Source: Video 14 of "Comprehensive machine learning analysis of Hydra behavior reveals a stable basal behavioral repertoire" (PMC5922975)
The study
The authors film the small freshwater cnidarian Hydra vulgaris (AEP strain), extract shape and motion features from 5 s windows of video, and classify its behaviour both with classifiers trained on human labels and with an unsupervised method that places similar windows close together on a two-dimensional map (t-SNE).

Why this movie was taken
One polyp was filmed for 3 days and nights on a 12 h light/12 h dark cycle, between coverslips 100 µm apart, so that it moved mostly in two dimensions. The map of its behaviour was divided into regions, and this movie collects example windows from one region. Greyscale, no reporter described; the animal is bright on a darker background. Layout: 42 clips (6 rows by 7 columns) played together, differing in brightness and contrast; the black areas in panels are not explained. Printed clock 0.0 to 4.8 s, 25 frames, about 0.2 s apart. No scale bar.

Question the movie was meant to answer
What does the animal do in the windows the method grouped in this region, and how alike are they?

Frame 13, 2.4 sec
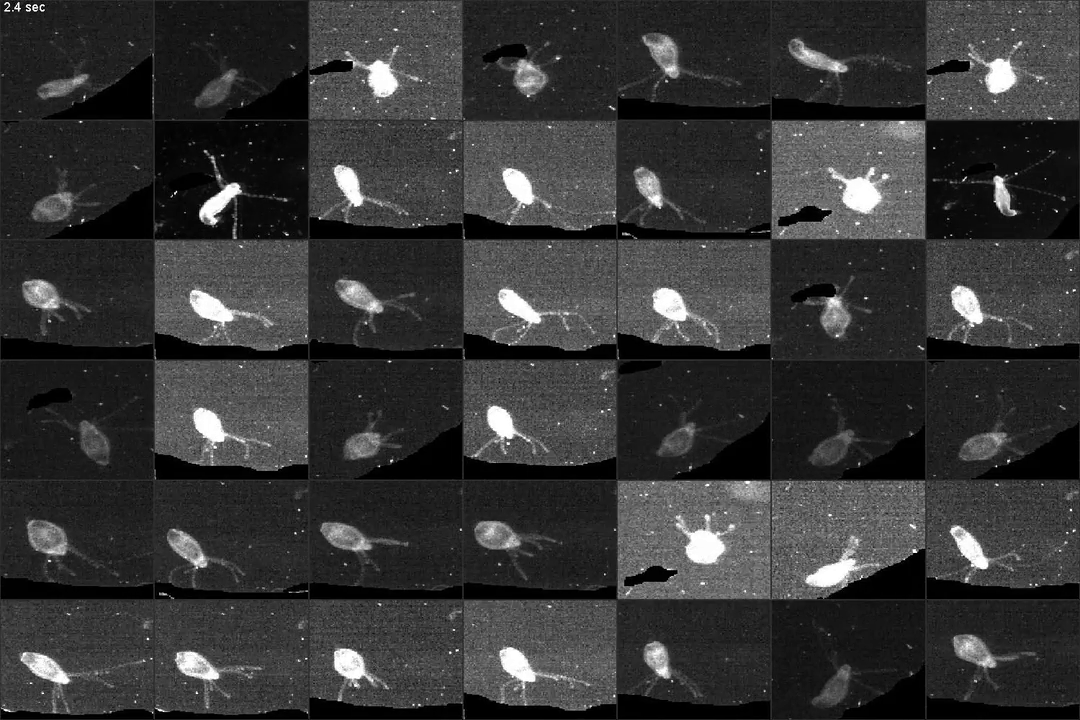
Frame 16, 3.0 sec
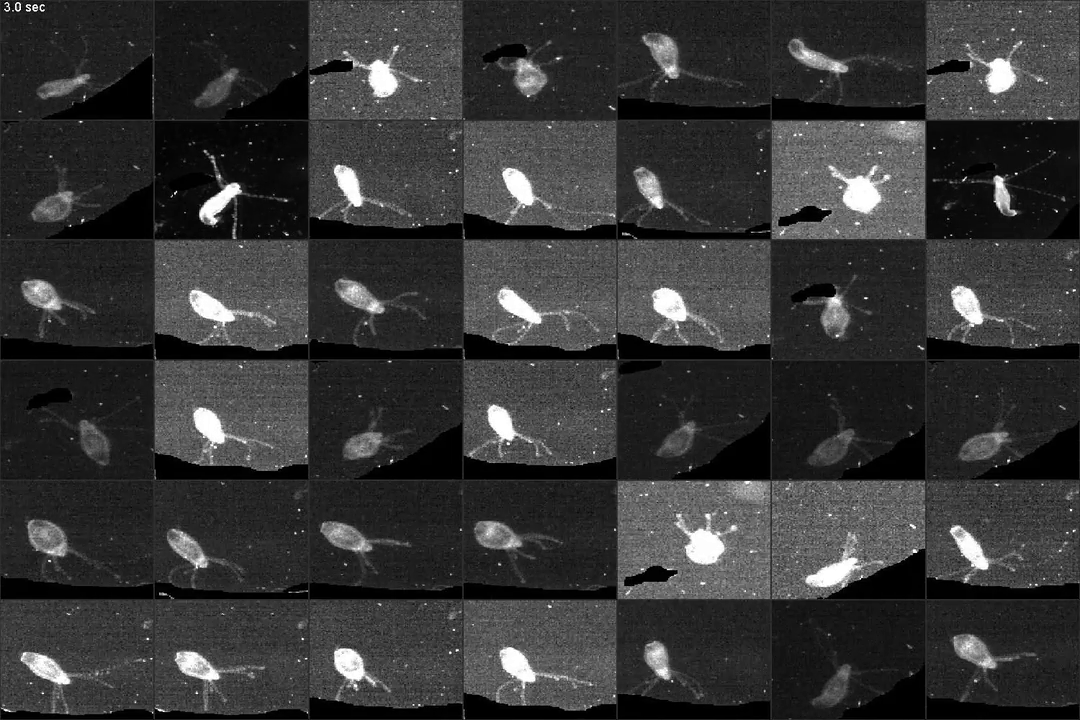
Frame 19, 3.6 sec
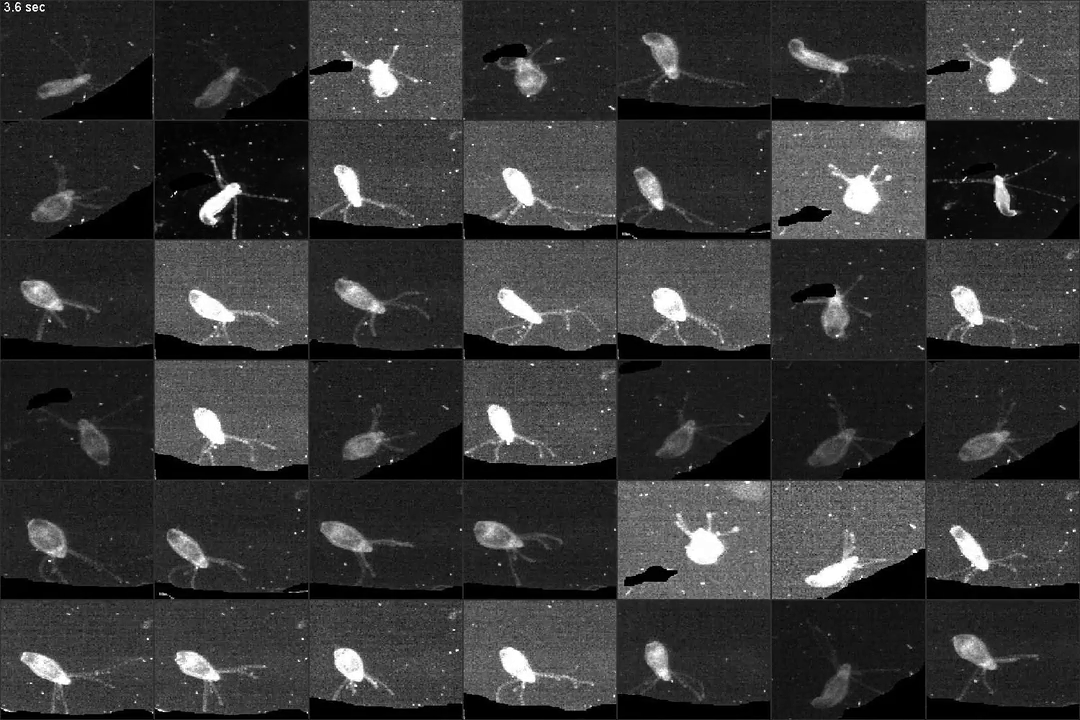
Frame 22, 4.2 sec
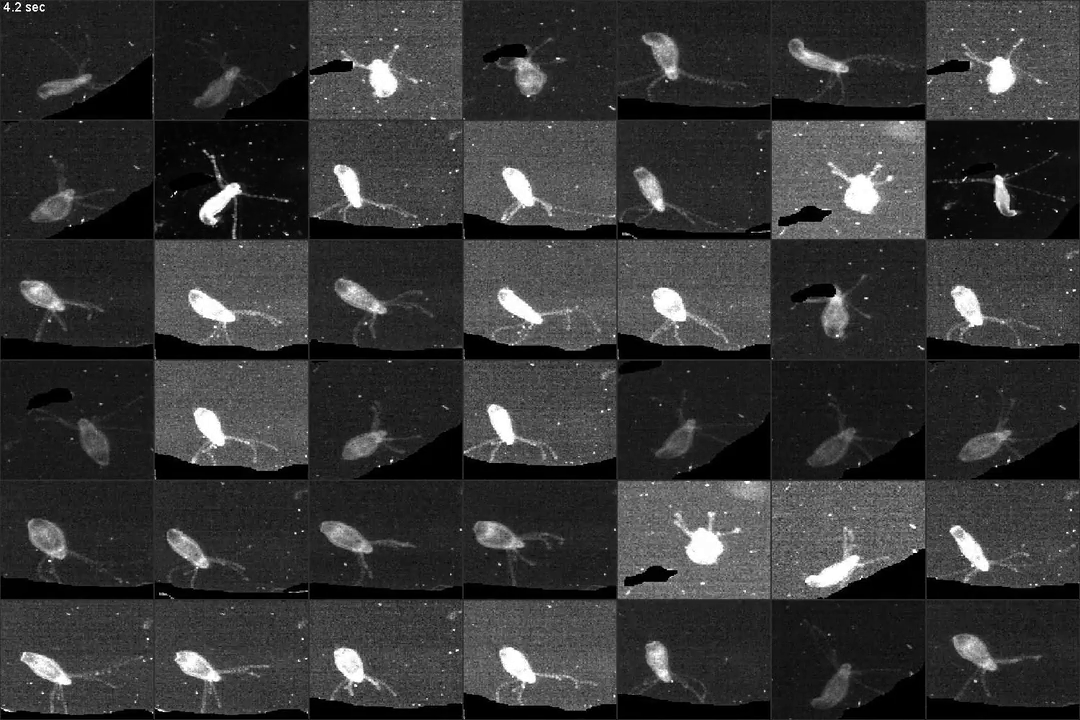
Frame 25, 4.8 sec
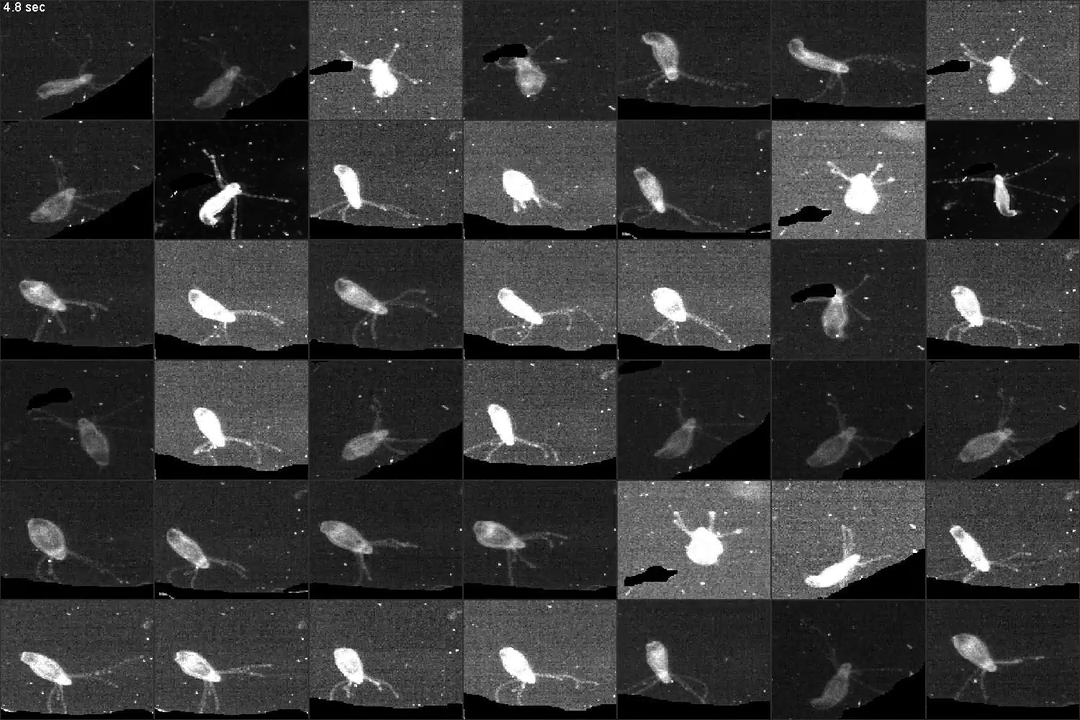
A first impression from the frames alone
Tentacles withdraw while the column is still lengthening, then the column contracts. Frames: long arms thicken and draw back from about 3.6 s. By 4.2 s they are short hooks and clubs while the column is still slightly longer than before. From 4.4 s the column shortens and rounds, undoing most of the previous lengthening by 4.8 s. Known: both parts are shortened by ectodermal longitudinal fibres, and neurons at the tentacle bases and neck have been reported to fire ahead of the body's motor circuit. Inference: a head-to-column delay of roughly half a second would be long compared with whole-body conduction, so it could mark a separate tentacle or head trigger that precedes the column contraction. Faster mechanics of thin arms, or an unseen touch at the head, are alternatives. This is one event only.

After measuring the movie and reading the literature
Two Hydra tentacles withdraw before the body contracts
In one five-second clip, two of a Hydra's tentacles pull in about 0.6 to 0.8 s before the body column shortens while two others pull in with it; none of 12 comparable contraction onsets inspected in another movie of the same recording showed clear tentacles-first order, and the cause is untested.

Three tests that would settle the cause are missing: how often tentacles withdraw without a column contraction, the order in later pulses of many bursts, and nerve or muscle recording. The long recording is not available, and my score failed in Videos 15 and 19. So the report keeps one claim: in 1 event, 2 of 4 visible tentacles shorten before the column.

Hydra shortens its body in bursts of pulses and lengthens between them. In this clip, one of 42 grouped as fast elongation, the column lengthens from 38.5 to 46.4 pixels by 4.2 s and shortens to 38.1 by 4.8 s. Two tentacles thicken and draw in from 3.6-3.8 s, while the column is still lengthening. The other two come in mainly with the column. The first reader's order is therefore right for half of the visible tentacles, with a lead of 0.6-0.8 s.

Is it a head trigger? Video 18 collects first contractions of bursts in the same recording. In 12 onset clips inspected, none shows clear tentacles-first order: tentacles mostly stay out or are towed, and in one they shorten together with the column. One further clip, r6c2, has early tentacles but a column already slowly shortening. Automatic leads in 13 events have a median of zero, with five positive; two of these were wrong on viewing, and three of one or two frames remain. A regular head-first order at initial contractions is thus not supported. Later pulses, to which this event may belong, remain untested.

Independent tentacle pulses are the leading account, at about even odds. Published recordings show activity confined to the tentacles, apart from whole-body bursts. But two results speak against mere coincidence. No other clip of the main movie has an equally large usable tentacle score, although dim clips are less sensitive. And late withdrawals in four Video 18 clips may be second whole-body pulses in an already short column, not independent tentacles. A touch near the chamber edge fits the delay, since touch responses average 0.5 s, but no object is seen. Tentacle-base neurons have been reported to fire first, favoured by bright blue light.

The passages read in the source paper and Figs 1, 5 and 6 do not report the order; Fig 5, which shows this experiment, plots column width only. What is left as new is a single timed example of a known ability, so interest is low.

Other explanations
1) Head or tentacle-base trigger, about 17%. For: order in this event; looser case r6c2; neurons at tentacle base and neck fire early in other work; no comparable tentacle withdrawal elsewhere in the main movie. Against: 2 of 4 tentacles did not lead; 0 of 12 inspected Video 18 onsets clearly agree, but these are initial contractions and may not speak for later pulses. 2) Touch or contact near the lower boundary exciting the two tentacles and then the body, about 18%. For: tentacles lie along that edge; touch evokes contraction, with signals rising within 0.1-0.2 s and an average response of 0.5 s, close to the lead here. Against: no object seen; untestable. 3) One command with faster mechanics in thin arms, about 10%. Against: the column still lengthened for three frames and two tentacles lagged. For: a column still refilling could mask a weak early muscle pull. 4) Projection, depth motion or masking artefact, about 5%. Against: visible thickening and retraction, fixed specks, two thresholds agree.

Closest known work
PMC8324302 (passages opened): muscle calcium and electrical activity confined to the tentacle region in tentacle contractions, whole-body in contraction bursts. Same: tentacles can act apart from the column. Differs: no tentacle-to-column delay in what I read. PMC8144215 (passages opened): tentacle-base and neck neurons fire before the body circuit at contraction onset, more easily in bright blue light; it also recalls older recordings separating tentacle pulses from contraction bursts. Same: head-before-body direction. Differs: neural, light-evoked, no tentacle shortening measured in the passages read. PMC7452734 (searched for 'tentacle'): only cites Rushforth and Burke 1971, tentacle pacemakers, not opened. PMC10942621: not opened. Left as new: one timed example in which two of four visible tentacles shorten 0.6-0.8 s before the column.

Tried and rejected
Tentacle-motion scores in Videos 15 and 19 failed (thousands of changing pixels per step in dark panels), so they are neither support nor refutation. Column drops in main-movie r2c5, r5c7 and r6c1 are single-frame segmentation jumps. Automatic lead in 13 Video 18 events: -1, -1, 0 (six times), +1, +1, +2, +4, +6 frames, median 0, so 5 of 13 are positive and 2 of 13 negative. On viewing, +4 (r3c5) and +6 (r3c4) are late picks of column onset. The +2 (r4c4) and two +1 (r3c2, r5c6) were not overturned by a finer measurement and remain as weak contrary evidence; one frame is the sampling limit. r5c2 (tentacles in, length rising) and r4c1 (tentacles in, noisy length) are ambiguous. Video 5 was viewed 0.4-2 s apart, too coarse for onsets.

